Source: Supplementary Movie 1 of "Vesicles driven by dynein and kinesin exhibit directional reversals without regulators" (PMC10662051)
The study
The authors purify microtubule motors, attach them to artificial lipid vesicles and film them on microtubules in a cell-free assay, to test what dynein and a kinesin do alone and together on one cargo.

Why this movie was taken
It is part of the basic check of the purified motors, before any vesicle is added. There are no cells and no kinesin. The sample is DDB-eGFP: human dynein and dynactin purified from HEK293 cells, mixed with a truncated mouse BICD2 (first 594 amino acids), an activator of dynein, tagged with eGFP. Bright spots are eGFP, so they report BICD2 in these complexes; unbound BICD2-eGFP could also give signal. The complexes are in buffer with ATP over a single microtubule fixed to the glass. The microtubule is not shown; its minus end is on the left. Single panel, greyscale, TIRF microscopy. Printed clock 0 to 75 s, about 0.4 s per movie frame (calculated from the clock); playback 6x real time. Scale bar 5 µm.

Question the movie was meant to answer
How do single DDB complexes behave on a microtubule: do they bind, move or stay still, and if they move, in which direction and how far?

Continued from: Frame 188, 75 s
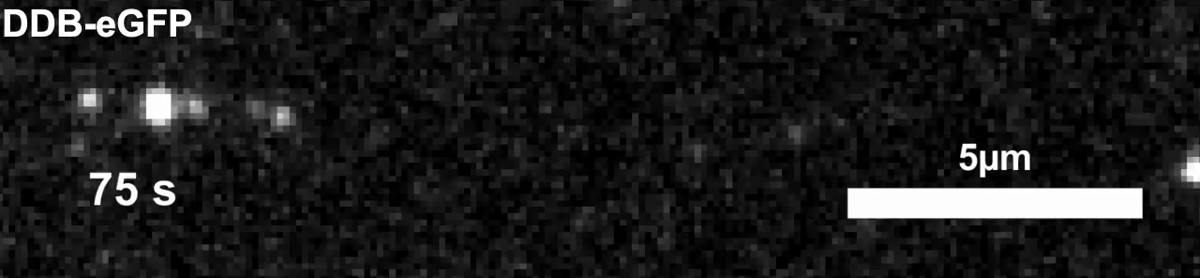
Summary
Dynein steps toward the microtubule's minus end using ATP; in other work, dynactin and BICD2 relieve its inactivity and give long runs. Here, purified DDB complexes landed, walked, stalled, shuffled both ways and sometimes disappeared by detachment or bleaching.

One complex ran 2.3 µm minus-endward at nearly 2 µm/s by 2 s, then paused and was lost. Another covered about 7 µm between 14 and 25 s, with slow phases; a fainter one ran nearly 6 µm at a steady 1 µm/s from 24 to 30 s, then crept. A bright complex, probably a cluster, landed at 48 s, moved out and slipped back 1.1 µm, then walked about 4 µm at 0.9 µm/s from 49 to 53 s, merging with a stalled complex's signal and moving beyond it. It reached a recurrently occupied minus-ward site, slipped back at 55-58 s, and returned by 60 s. A faint complex walked nearly 5 µm at 0.4 µm/s from 59 to 71 s, while a bright one landed at 70 s and walked 3.3 µm by 73 s. Switching between coordinated stepping and weakly bound diffusion probably explains this mixture, with crowding or obstacles contributing.

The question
The movie answers it partly. BICD2-eGFP signals bind along one continuous, gently curved track, and all the clear sustained runs go toward the minus end: 1-2, 14-25, 24-30, 33-36, 49-53, 59-71 and 70-73 s show this. Runs cover roughly 2-7 µm, most at about 1 µm/s when moving, with slower ones near 0.4 µm/s and one short run near 2 µm/s. Other complexes stay still for seconds or move back and forth, with plus-endward shifts of about 1 µm or less (8-13, 46-50 and 55-58 s), plus one doubtful faint shift near 10-11 s. I saw no convincing sustained plus-end run. Typical run length remains unclear: identities are lost in crowds, several runs end in stalls, and the unseen microtubule, saturation and possible clusters prevent certainty about single complexes.

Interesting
First, speeds differ on one track at one time: about 0.1, 0.4 and 1 µm/s all occur around 70 s. One- versus two-dynein complexes could explain part of this, since BicD complexes with two dyneins moved faster in another assay (PMC6056235); state switching could explain the rest, because single complexes also change speed. I am fairly sure of the difference, but not its cause; two-colour dynein labelling, with kymographs and bleaching-step counts, could test it.

Second, a site at the minus-end side is occupied for most of the movie, and the cluster returns to it after slipping back. The track traced by all signals together stops abruptly there, and the few signals beyond it never walk, so it is probably the microtubule's minus end, where DDB accumulates in other assays (PMC6056235); a strong obstacle is not excluded. The slips back show that waiting there is reversible. Label the microtubule and compare many filaments, including end-marked ones.

Third, the cluster merges with a stalled complex at 51 s and continues without pausing, leaving weak signal behind, perhaps by changing protofilament; single DDB complexes bypassed obstacles elsewhere (PMC6783262). I am moderately sure of passage, since exchange or detachment remains possible. Differently coloured DDB populations, tracked in three dimensions on suspended microtubules, would distinguish these.

